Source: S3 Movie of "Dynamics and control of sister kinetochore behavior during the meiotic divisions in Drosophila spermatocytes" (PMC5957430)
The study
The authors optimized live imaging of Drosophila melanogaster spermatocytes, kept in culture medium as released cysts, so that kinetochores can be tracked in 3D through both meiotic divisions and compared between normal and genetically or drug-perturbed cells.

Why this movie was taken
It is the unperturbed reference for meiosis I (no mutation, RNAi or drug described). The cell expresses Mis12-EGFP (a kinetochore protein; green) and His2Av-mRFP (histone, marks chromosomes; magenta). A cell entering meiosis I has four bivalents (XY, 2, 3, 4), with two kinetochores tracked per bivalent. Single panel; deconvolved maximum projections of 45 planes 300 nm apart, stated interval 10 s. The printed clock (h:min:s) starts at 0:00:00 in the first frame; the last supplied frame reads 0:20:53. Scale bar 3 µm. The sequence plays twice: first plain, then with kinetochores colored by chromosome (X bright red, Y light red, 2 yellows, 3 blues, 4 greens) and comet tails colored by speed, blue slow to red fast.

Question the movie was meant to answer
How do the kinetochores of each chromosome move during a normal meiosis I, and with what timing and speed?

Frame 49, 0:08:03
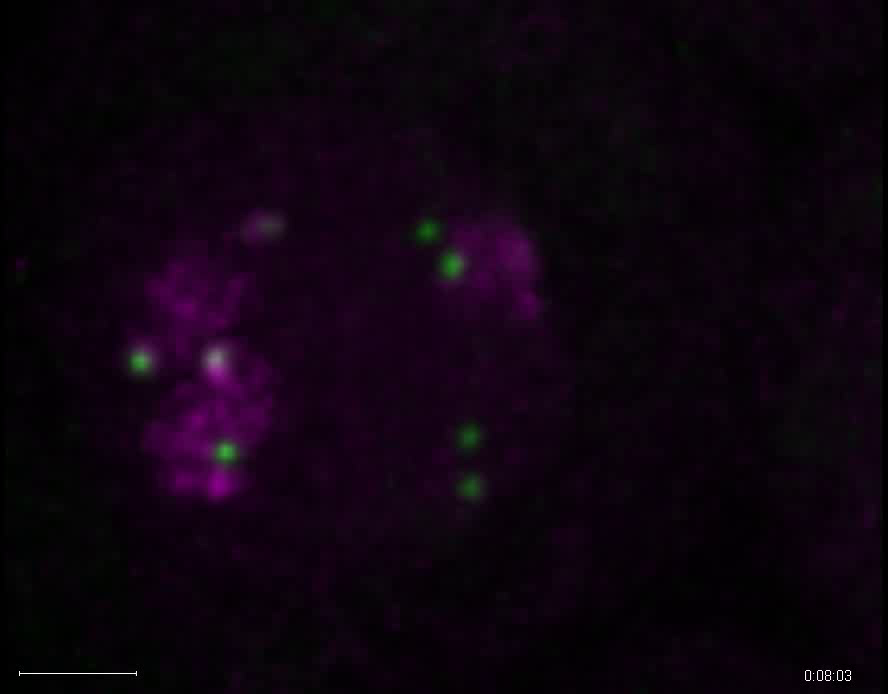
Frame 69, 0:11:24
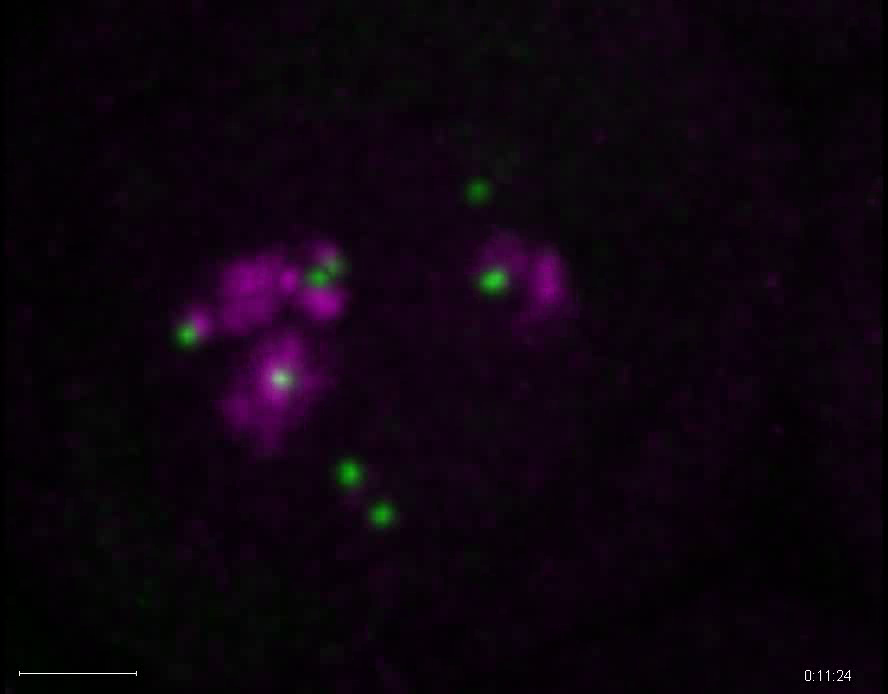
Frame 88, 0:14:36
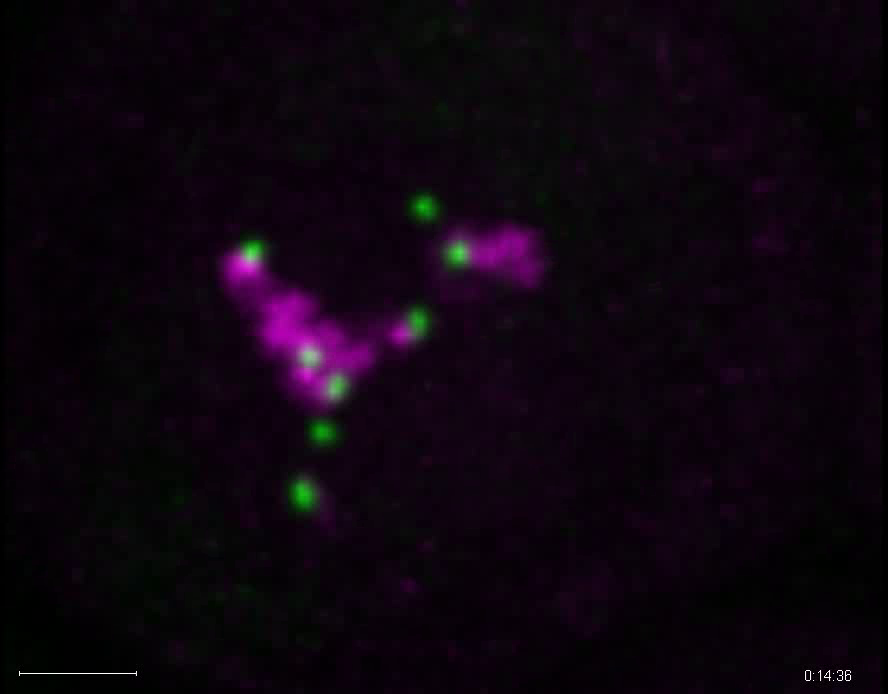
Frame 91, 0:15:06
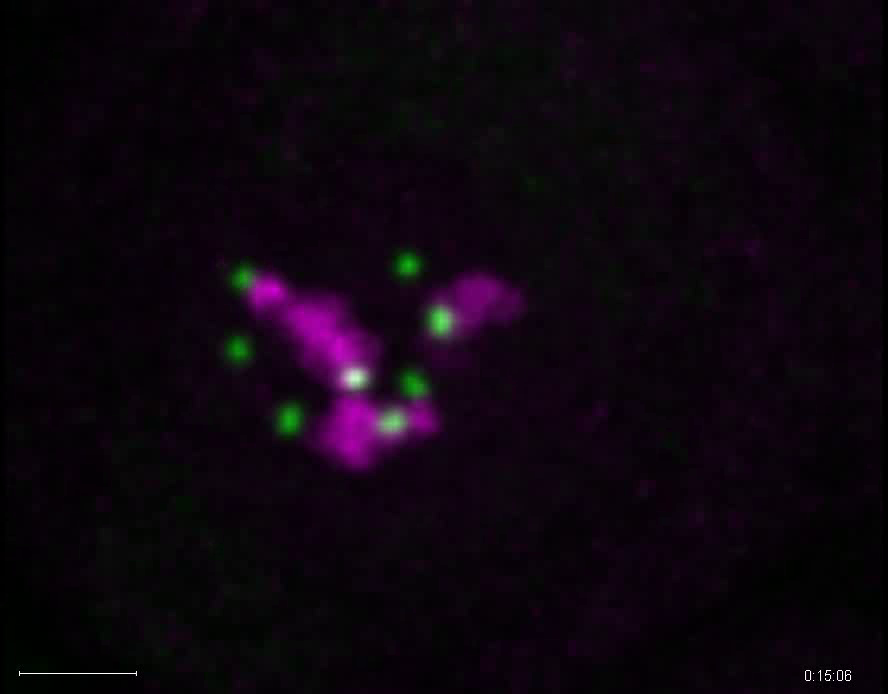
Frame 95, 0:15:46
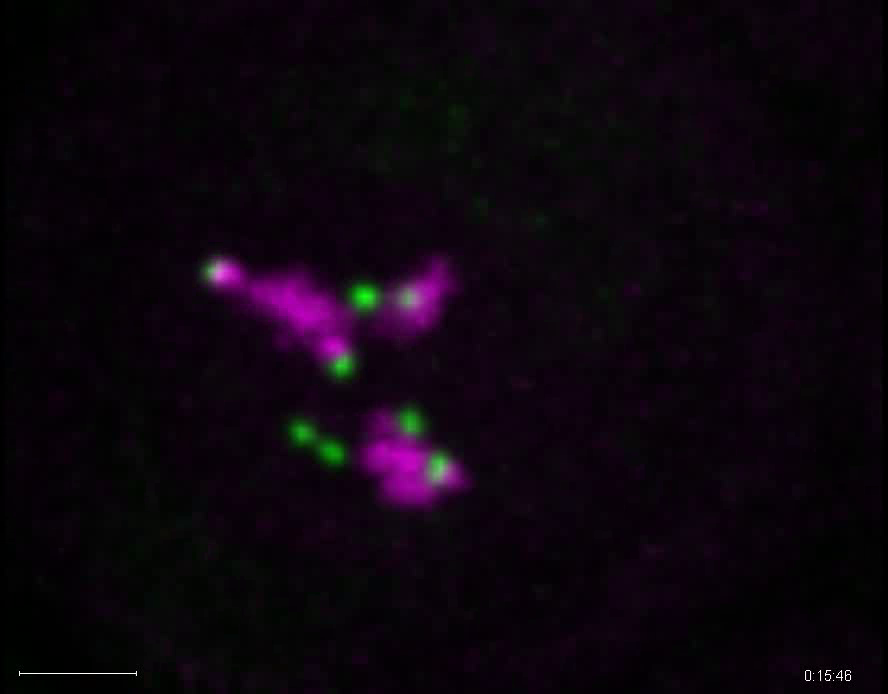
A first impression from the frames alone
One kinetochore of the presumed XY bivalent carries almost no visible His2Av chromatin. Seen: from about 0:10 to 0:15:16 one Mis12 spot of this bivalent stands apart (up to about 2.3 µm from its partner at 0:11:24) with no detectable histone beside it or between the two. All visible chromatin stays with the partner. At 0:34:33 and 0:35:33 the presumed XY kinetochore of one group again has almost no chromatin nearby, while its opposite trails a large mass. Established: X and Y are both large, so near-total asymmetry is not expected from DNA content alone. Inference: one sex chromosome, perhaps Y, may be poor in His2Av-mRFP or unusually extended near its centromere. It may instead lie inside the shared mass until release. The notes describe the side-hanging chromatin but not this persistent asymmetry. Continuity of the kinetochore from prometaphase to anaphase is inferred.

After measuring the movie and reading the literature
Sex chromosomes' bare kinetochores reflect histone-poor heterochromatin, already reported
In this dividing fly sperm-precursor cell one sex-chromosome attachment point does look free of tagged histone early and again late, but it is not the same one both times, and the paper itself explains that the Y and the centromere end of the X carry very little of this histone marker.

Male flies pair X with Y through ribosomal DNA near their centromeres. The first reader noticed that one kinetochore of this pair seems to carry no tagged histone, both while the pair hangs beside the others and when the chromosomes part, and suggested that one chromosome, perhaps Y, is poor in the marker throughout. DNA dye, FISH and 3D stacks, the decisive tests, are not available; what follows is one cell in projection.

The bareness is there. In the 31 frames between 58 and 92 where the two kinetochores are clearly apart, histone within 1 µm averages 13.0 at one and 35.0 at its partner. Chromosome 4, a built-in bare control, gives 7.9; chromosomes 2 and 3 give 31.9 and 69.5. In anaphase one kinetochore leads a detached chromatin body and the other does not, although local intensity beside the two is equal.

The continuity is not. The authors' own tracks show that the early bare kinetochore is the one that later pulls the chromatin body; its partner, which sat in the chromatin early, leaves bare. Mis12 brightness agrees: the partner is brighter in 161 of 162 frames, and viewing the largest jumps shows no swap, although one step is faster than the plotted curve. This meets the refuter that the finding set for itself.

The paper already accounts for both halves. S1 Text says that Y contains very little His2Av-mRFP, that X proximal heterochromatin is also very poor, and that the Y centromere usually lies nearer the visible X euchromatin. S5 Fig shows the far X kinetochore in prometaphase, the bare bright Y kinetochore at anaphase, and a diagram. So the early bare kinetochore is best read as X and the late one as Y. Of four other movies opened, S4 repeats the anaphase half and S5 the prometaphase half; S7 and S8 are not clean tests. The greater centromere protein on Y was published earlier.

One discrepancy remains. The legend says X is bright red and Y light red. The brighter kinetochore is light red in S4 (18/18 frames), S5 (163/165) and S8 (19/19), but bright red in S3; S7 is mixed. I infer that S3's two colours are exchanged, a labelling matter.

Seen: bareness in both phases, the change of which kinetochore is bare, the brightness ranking. Inferred: X and Y identities. Untested: why the marker is low. The result is ordinary and is in the source paper.

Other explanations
1. One and the same chromosome, Y, is bare early and late (first reader). For: Y is His2Av-poor. Against: the authors' tracks and Mis12 brightness place early bareness and the late trailing body on the same, dimmer kinetochore. About 3%.
2. Focus, projection or display clipping hides histone. For: 2D projections, unknown scaling. Against: partner and autosomes bright in the same frames, chr 4 as matched bare control, nothing at high gain. A faint residual signal is possible. About 5% as main cause.
3. Track or bivalent error. For: 13 steps exceed 40 px, the largest 78 px in 10 s (0.20 µm/s, about 1075 s), above the roughly 0.13 µm/s plotted near that time in Fig 4B; smoothing in the plot is possible but not checked. Against: frame-by-frame views over the large jumps show each sphere landing on a Mis12 spot, with the bright halo staying with bright red, and the ranking holds on both sides. About 4%.
4. DNA truly absent from that kinetochore. Against: it segregates as half of a bivalent and the authors place heterochromatin there. Below 1%.

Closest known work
Nearest: PMC5957430 (source, opened): same phenomenon, marker and cell type, explained and used for chromosome identification; it does not narrate the early/late change for this cell, but its text and diagram imply it. Left as new: only the apparent S3 colour-key discrepancy.
PMC3531477 (opened by passages): Y centromere has about twofold more Cid and Cenp-C, backed by X/0 males; same identity cue, no His2Av chromatin comparison found.
PMC9359577 (opened by passages): same markers used to recognise bivalents; X and Y coloured alike; different question.
PMC6538143, PMC7529252 (opened by passages): XY pairing at rDNA; no passage returned on X/Y His2Av asymmetry.
PMC3124471 (listing only): H2Av nucleosomes in heterochromatin; not opened.

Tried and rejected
Local His2Av disks in anaphase do not discriminate X from Y, so segmented trailing masses were used. Frames 80, 95-97 and 110-196 are not usable for bareness (overlap in projection). S7: automatic reading of red spheres is inconsistent; speed-coloured tails may contaminate it and its legend says Y is not in the stack at the start. Fig 4B could not test the colour exchange. S1, S2, S6 and S9 were not opened. Four literature queries only.

